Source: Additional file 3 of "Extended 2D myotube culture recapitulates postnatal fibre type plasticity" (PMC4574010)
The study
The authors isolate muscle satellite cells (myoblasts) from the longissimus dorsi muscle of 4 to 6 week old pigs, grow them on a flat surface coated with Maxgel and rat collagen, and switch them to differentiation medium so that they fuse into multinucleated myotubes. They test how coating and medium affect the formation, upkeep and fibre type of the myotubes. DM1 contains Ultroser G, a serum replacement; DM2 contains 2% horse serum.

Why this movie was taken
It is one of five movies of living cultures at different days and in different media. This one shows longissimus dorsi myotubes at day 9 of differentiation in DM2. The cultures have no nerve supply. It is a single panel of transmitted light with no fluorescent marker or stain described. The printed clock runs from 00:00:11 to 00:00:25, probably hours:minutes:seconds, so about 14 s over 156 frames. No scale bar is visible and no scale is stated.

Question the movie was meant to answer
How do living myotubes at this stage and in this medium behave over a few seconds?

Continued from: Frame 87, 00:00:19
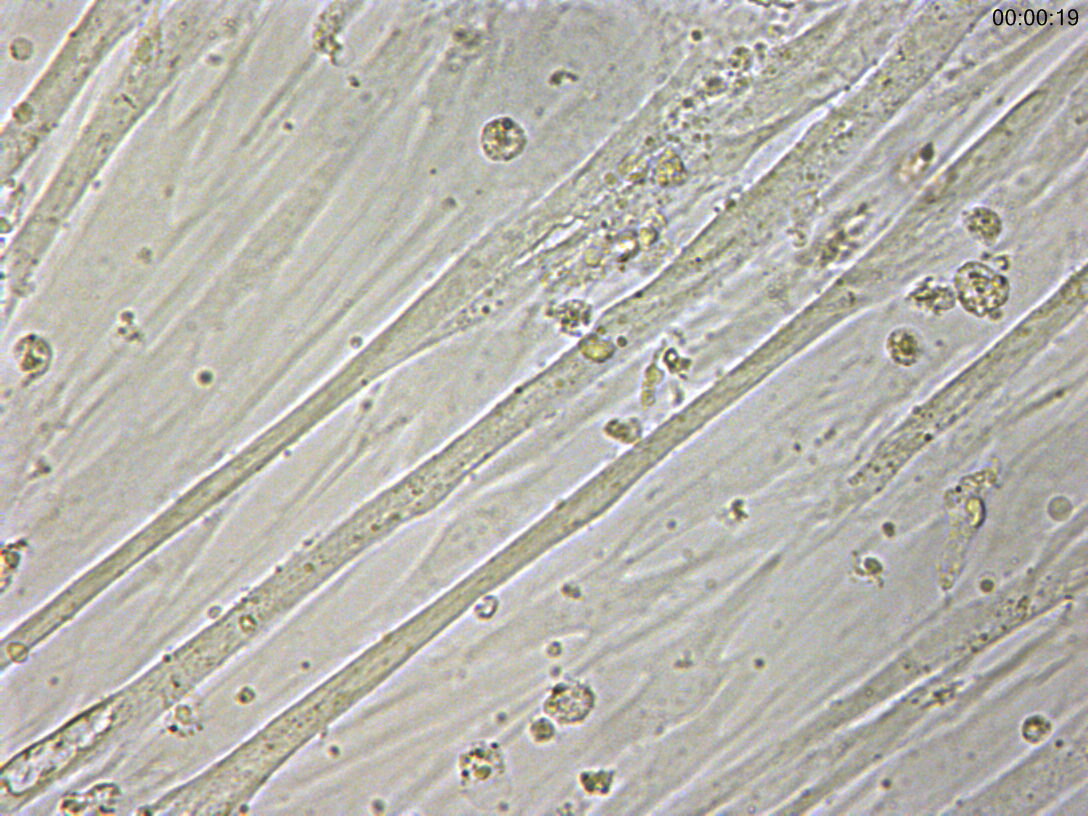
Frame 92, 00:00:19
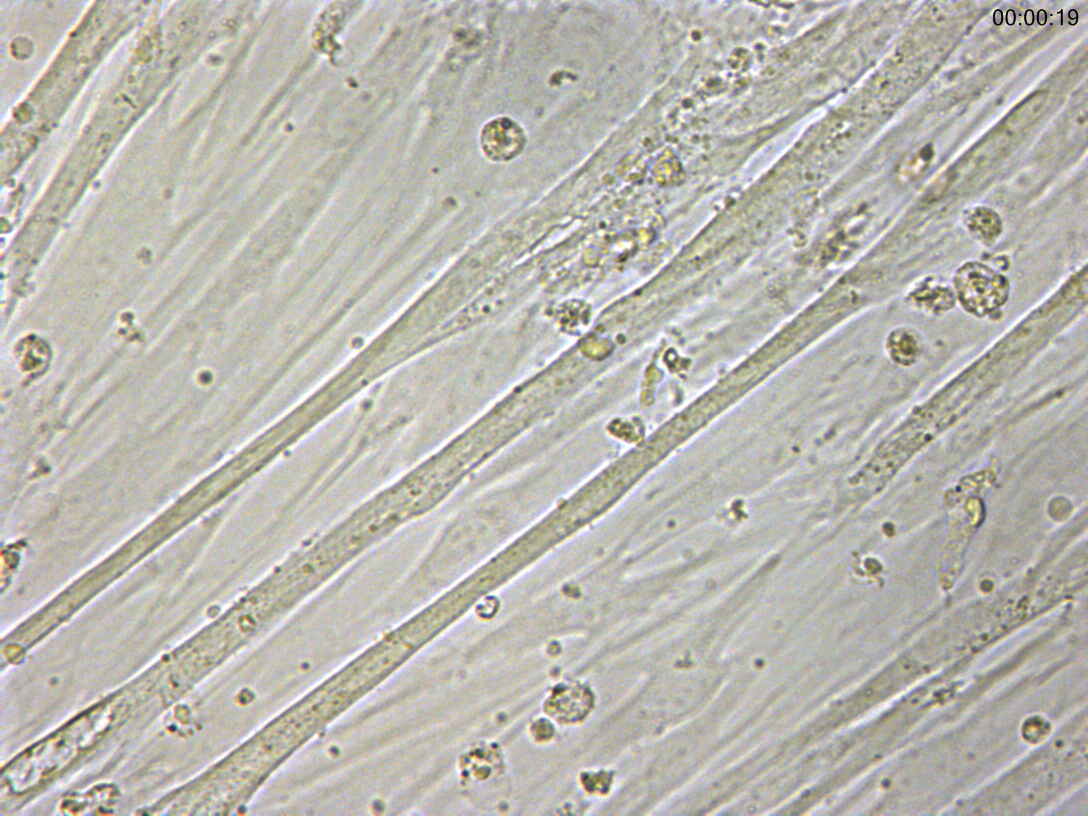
The smooth myotube completes its relaxation and then rests. The granular clump creeps the last short distance away from the splayed end, mostly in the first frame, and then stays put. This small, slower tail after the rapid recoil fits the last cross-bridges detaching as calcium is cleared, with the tube settling back elastically. The film cannot separate falling calcium from viscous drag. Returning to rest suggests that calcium clearance still keeps pace with release after seven beats.

Only about half a second has passed since the recoil, less than any earlier gap, so this quiet is expected.

At the end of the interval the vacuolated tube and the tube leading into the vesicle-filled mass fire again, about 1 s after their last beat. Their movement is small but appears in both at once, and it is absent from the blunt-ended tube and the free cells.

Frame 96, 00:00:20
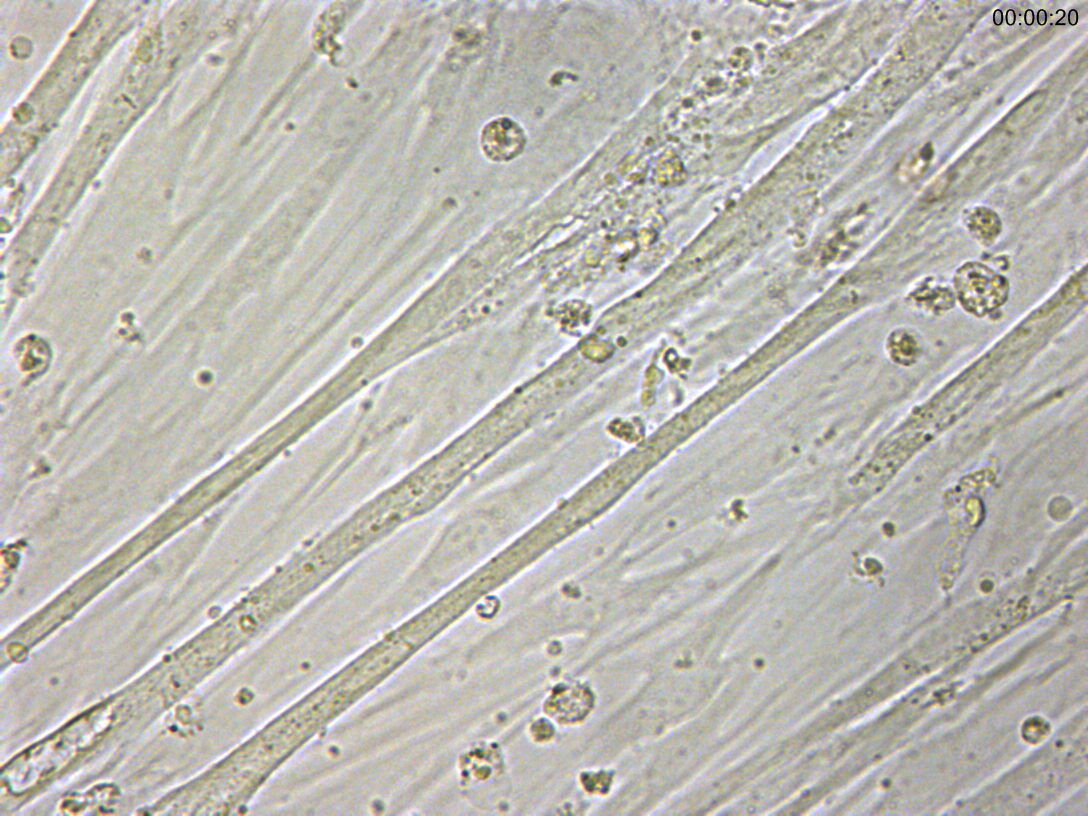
The smooth myotube stays at its relaxed length, about 1 s after its seventh twitch. The granular clump and the small vesicle against it hold their positions, which means no residual tension is building. Its gaps have run from about 1 to 1.5 s, so the next twitch is not yet overdue.

The vacuolated tube and the tube leading into the vesicle-filled mass complete the beat begun just before. The vesicles of the mass and the vesicle at the narrow tube's far end slide back toward their resting places within about 0.2 s, and the vacuoles follow at most a frame later, while the free rounded cells stay fixed. Small as it is, this is a relaxation that has followed every beat of this pair, at a pace close to one per second. The two tubes lie against each other around the mass, so they may be branches of one syncytium or incompletely fused neighbours; the boundary between them is not resolved.

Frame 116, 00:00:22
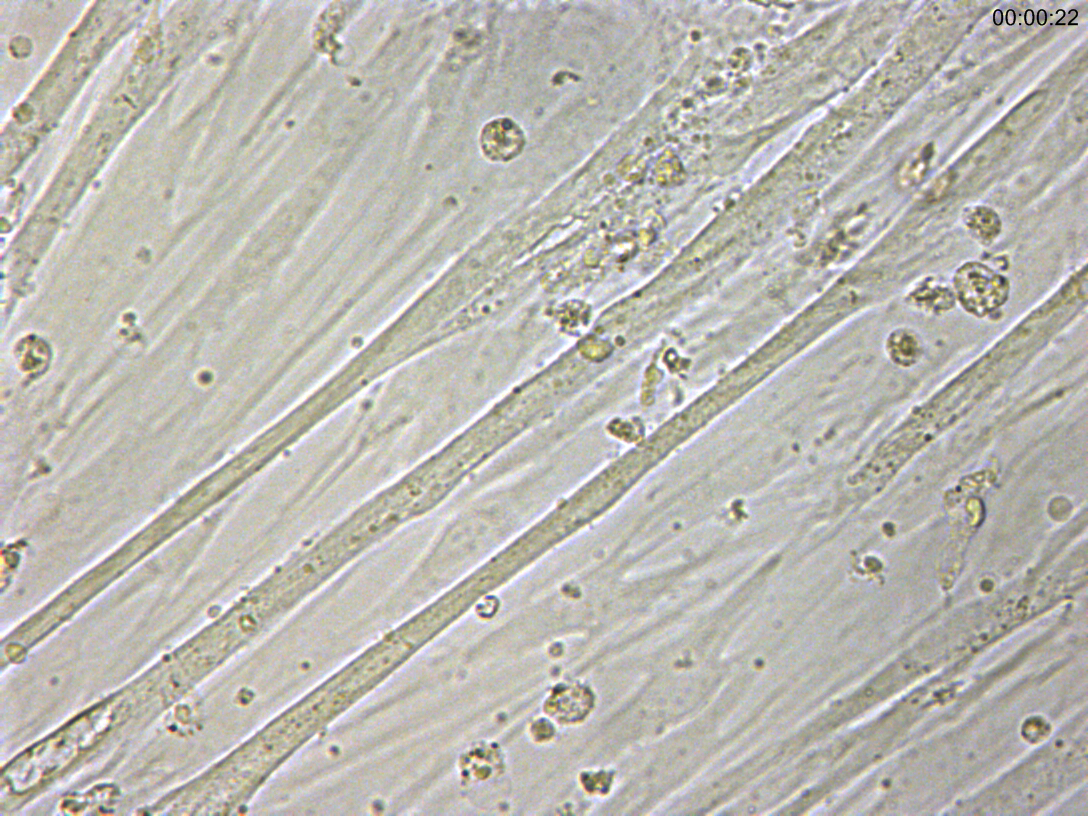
The smooth myotube fires twice more, its eighth and ninth twitches, about 1.3 s after the seventh and then about 1.2 s later. Each time its granular clump, vesicle and edge spur jump toward the splayed end, as far as in earlier beats, and are back at rest within about 0.3 s. Full return suggests that calcium removal still keeps pace, and the steady excursion argues against fatigue. The gaps stay within the range already seen, so this is loosely timed repetitive firing, probably from an excitable membrane or calcium store that needs a second or more to recover.

The vacuolated tube and the tube leading into the vesicle-filled mass also beat twice, about 1 s apart, each time slightly after the smooth tube. The lag differs, about 0.4 s and then 0.2 s, so they are probably not being driven by it. Within the pair both tubes start together to within about 0.1 s. In rat cultures without neurons, recordings suggested electrical coupling between neighbouring myotubes, possibly through unfinished fusion [PMC5095645]; that could explain the synchrony here.

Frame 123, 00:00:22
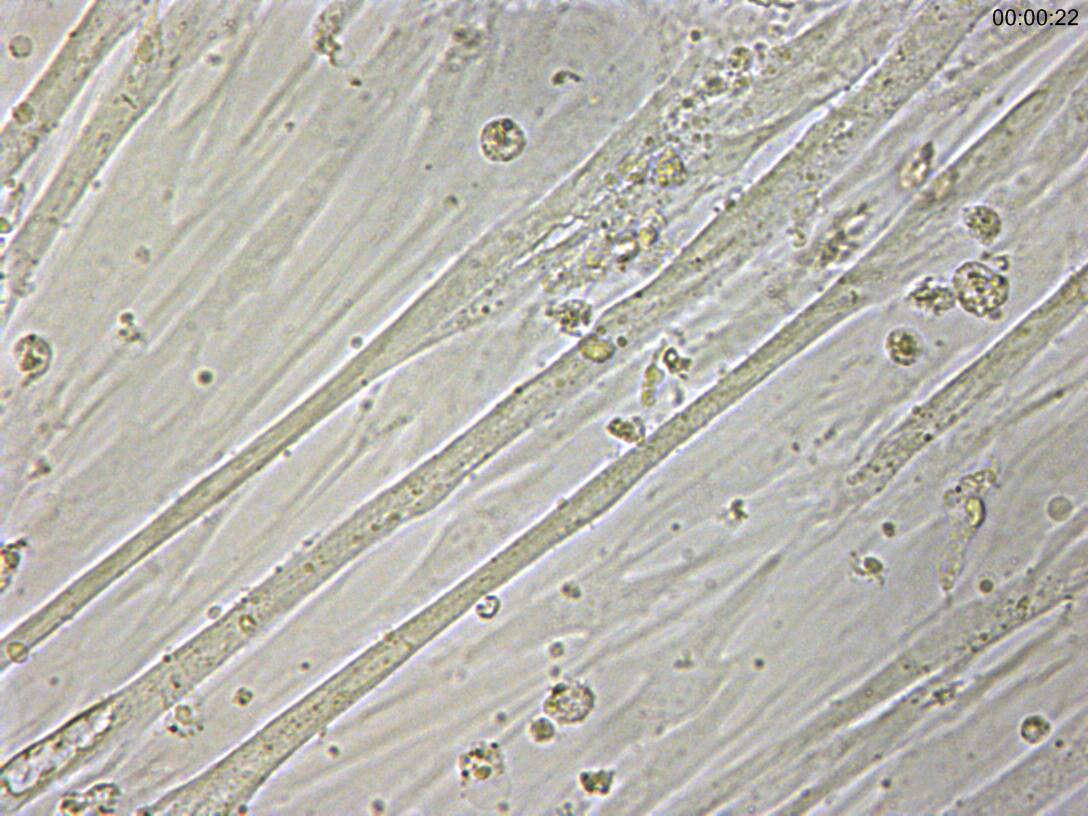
The smooth myotube rests through this interval of a little over half a second. The granular clump and small vesicle against it hold their relaxed positions, and the tube's texture stays sharp. There is no slow creep, so no leftover tension is visibly draining away after the ninth twitch, which fits calcium having been largely cleared.

The silence is shorter than any gap the tube has shown, so it is simply the normal time between beats, during which the membrane or calcium store is probably recovering toward threshold.

The vacuolated tube and the tube leading into the vesicle-filled mass begin the interval still contracted and relax within about 0.2 s. The narrow tube returns first and the vacuolated stretch about a frame later, which may mean calcium is cleared more slowly there or simply that a different mechanical load acts on it. The blunt-ended tube stays still.

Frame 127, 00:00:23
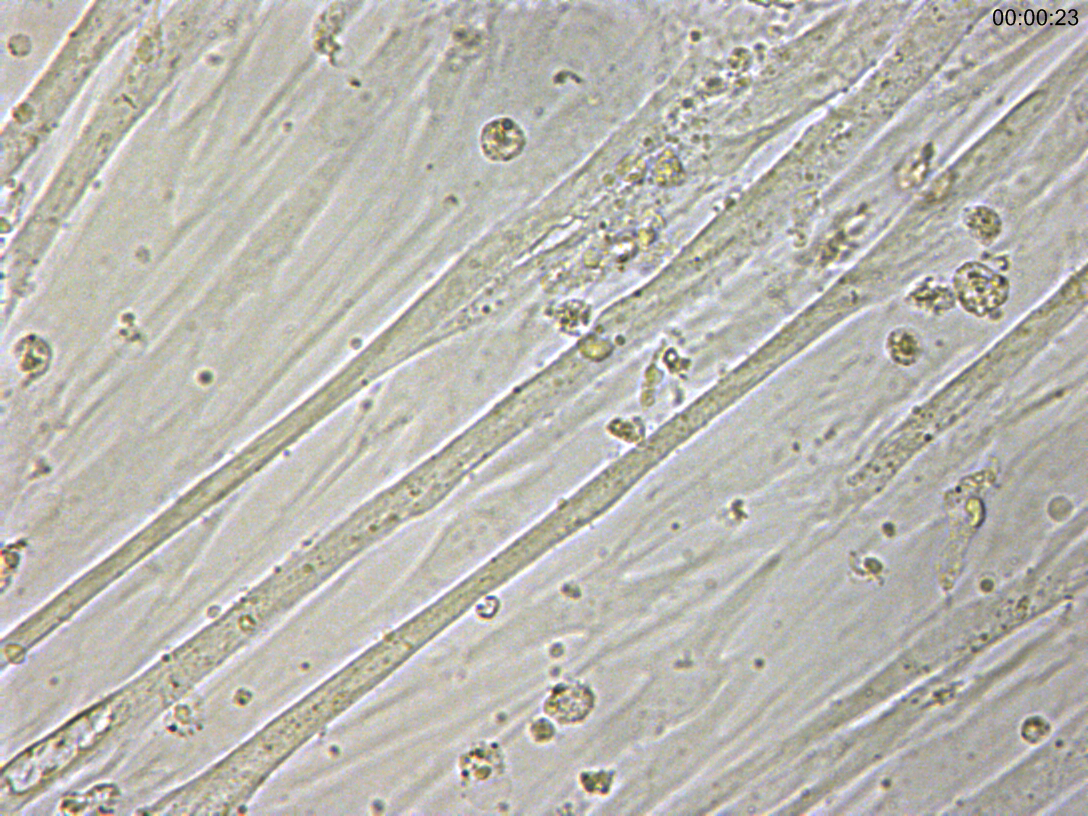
The smooth myotube remains relaxed, about 1.3 s after its ninth twitch. The granular clump and small vesicle against it hold their resting positions. That is close to its average spacing, so the next twitch is due, and its membrane or calcium store is probably still just below threshold.

The vacuolated tube and the tube leading into the vesicle-filled mass contract again in the last two frames, about 1 s after their previous beat. Vesicles in the mass and the small vesicle at the narrow tube's far end slide along its axis, away from the upper reach of the tubes, while the vacuoles in the neighbouring tube move the opposite way, inward. The free rounded cells stay fixed. Opposite movements starting together mean that more than one stretch shortens at once, so passive tugging from a single point outside the field does not explain it. The smooth tube lies still meanwhile, so this excitation does not reach it.

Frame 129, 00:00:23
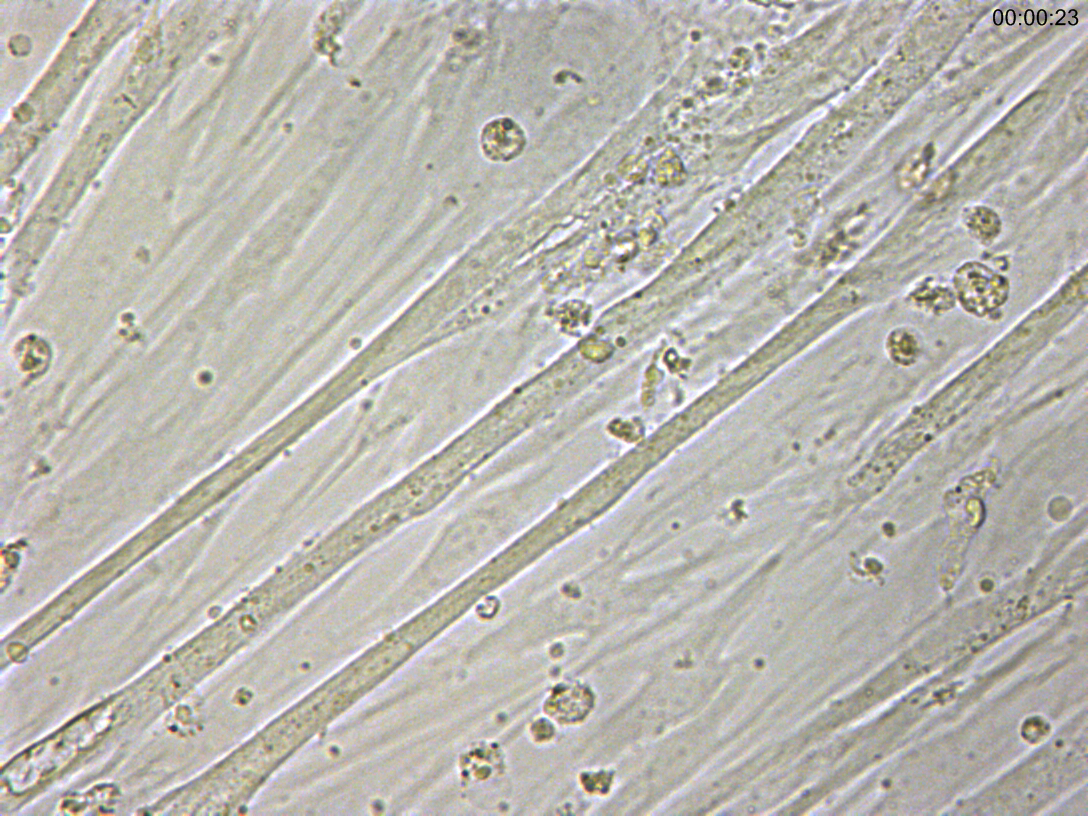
The vacuolated tube and the tube leading into the vesicle-filled mass now relax. The small vesicle at the narrow tube's far end and those in the mass slide back, the vacuoles return outward, and all are essentially at rest by the current frame, while the free rounded cells hold still. The whole beat has taken about 0.3 s, the same brief course as their earlier ones. Relaxation this quick fits prompt calcium removal, probably by SERCA, with elastic recoil, and suggests that even the tube carrying large vacuoles retains working release and reuptake.

The smooth myotube stays relaxed for another 0.2 s or so, with the granular clump and small vesicle against it at their resting positions. Nearly 1.5 s has now passed since its ninth twitch, close to the longest gap it has shown, so a beat is due but not clearly missed.

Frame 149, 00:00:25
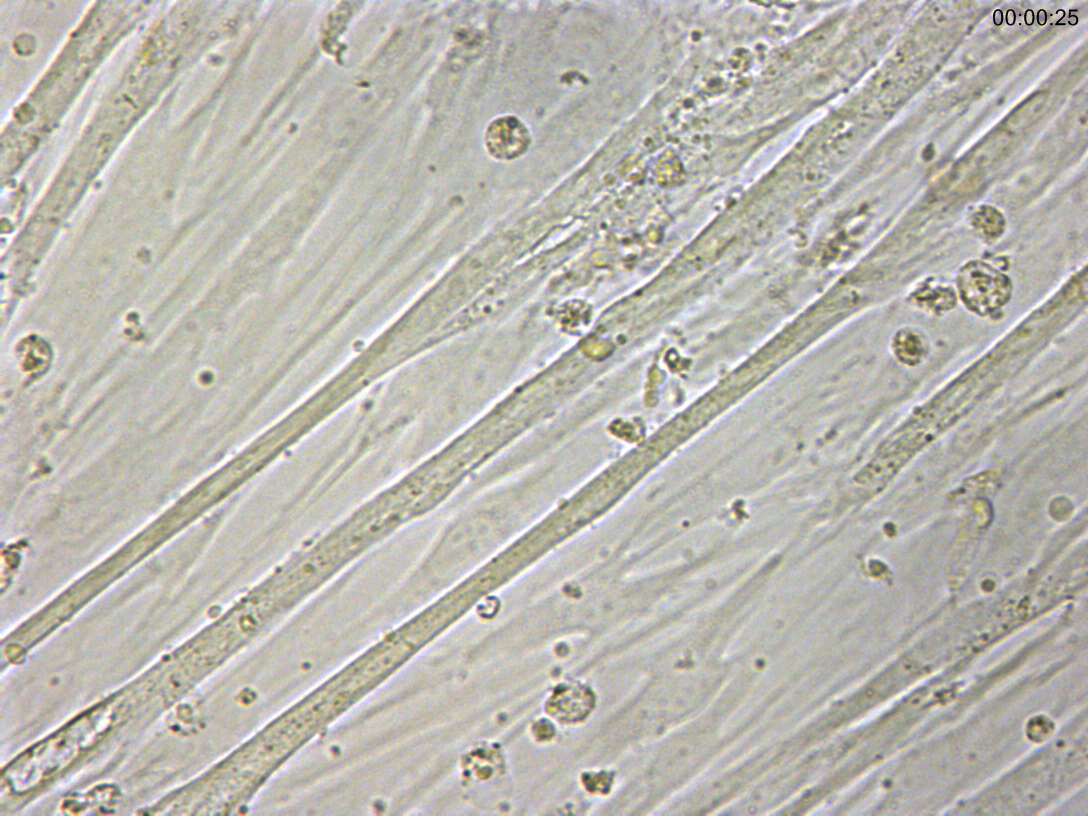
The smooth myotube fires twice more, its tenth and eleventh twitches. The tenth comes at the very start of the interval, about 1.6 s after the ninth, and the eleventh about 1.3 s later. In both, the granular clump and small vesicle are caught displaced toward the splayed end, as far as before, and they are back at rest well before the current frame. Gaps of this kind, between about 1 and 1.6 s, fit loosely timed spontaneous firing without long silences, and the constant size argues against fatigue.

The vacuolated tube and the tube leading into the vesicle-filled mass beat once about midway and again at the end, still about 1 s apart. Neither beat coincides with a twitch of the smooth tube, which strengthens the case for two independent rhythms.

Loose material above the layer blurs midway, and all the cells then shift slightly together, including the blunt-ended tube's tip. This suggests a change of focus or a small disturbance, not cell migration or contraction.

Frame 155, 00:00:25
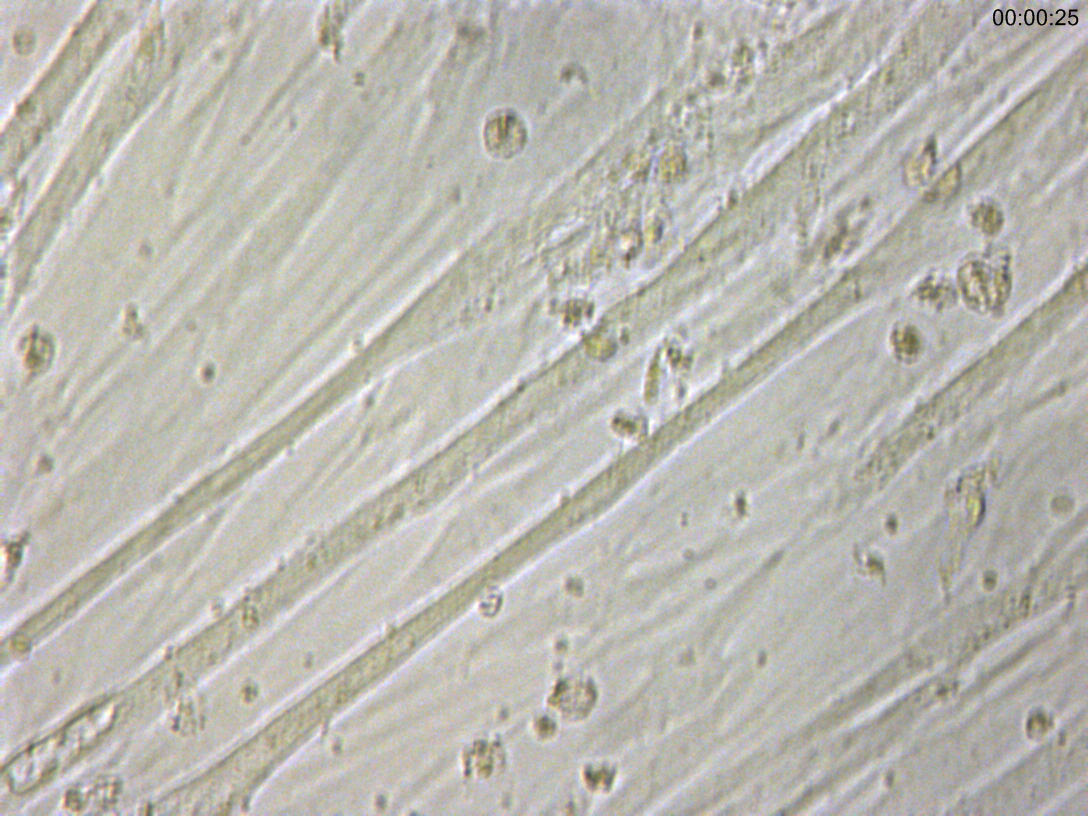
The smooth myotube stays relaxed for about half a second, with no twelfth twitch visible. Its granular clump and small vesicle hold their resting positions beside the sharp-edged tube. About 1 s has passed since the eleventh twitch, less than its usual gap, so this rest is expected.

The vacuolated tube and the tube leading into the vesicle-filled mass finish the beat already under way and relax within about 0.2 s, still on their schedule of about one per second.

In the current frame every myotube, rounded cell and underlying spindle cell smears together in one direction, oblique to the tubes' axis. Only a jolt to the dish or camera fits that, not contraction, and it supports reading the earlier shared shift as a disturbance. A twitch hidden in this frame cannot be excluded.

Over these 14 seconds, the smooth tube twitched eleven times at loosely spaced intervals, while the other two tubes beat together fourteen times, more regularly. Excitation-contraction coupling therefore probably works in at least three tubes without a nerve. The blunt-ended tube showed no contraction, from immaturity, damage or simply rare firing.

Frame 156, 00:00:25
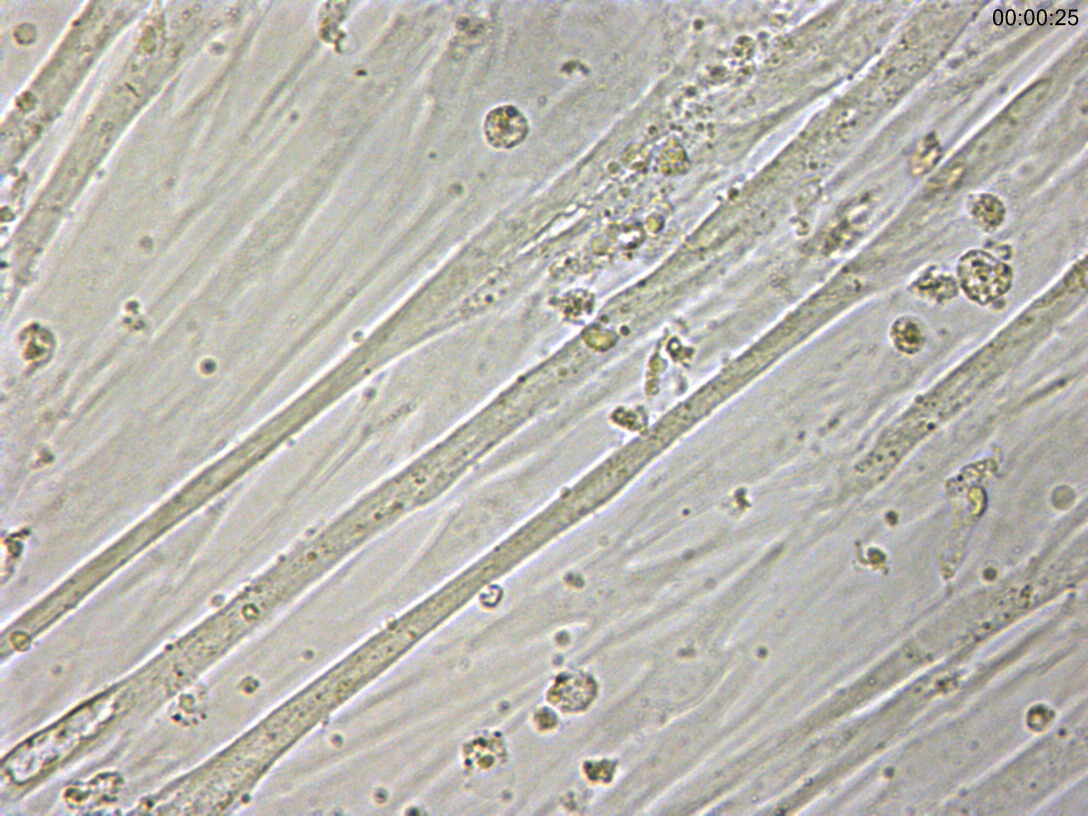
The smooth myotube comes out of the disturbance at its relaxed length, so this interval adds no twelfth twitch. Its granular clump and small vesicle are sharp again and keep their places relative to the free rounded cells, to within the uncertainty of the smeared frame. Every cell has moved by nearly the same small amount, including the blunt-ended and vacuolated tubes, which a jolt to the dish or camera explains and a contraction of one tube does not.

The tubes and the granular cells on them stay in place, so their attachments withstood the jolt. Mechanical disturbance can excite cultured muscle elsewhere, but one sharp frame afterwards is too little to show whether it did here. The count remains eleven twitches in the smooth tube, and fourteen smaller beats shared by the vacuolated tube and the tube leading into the vesicle-filled mass.

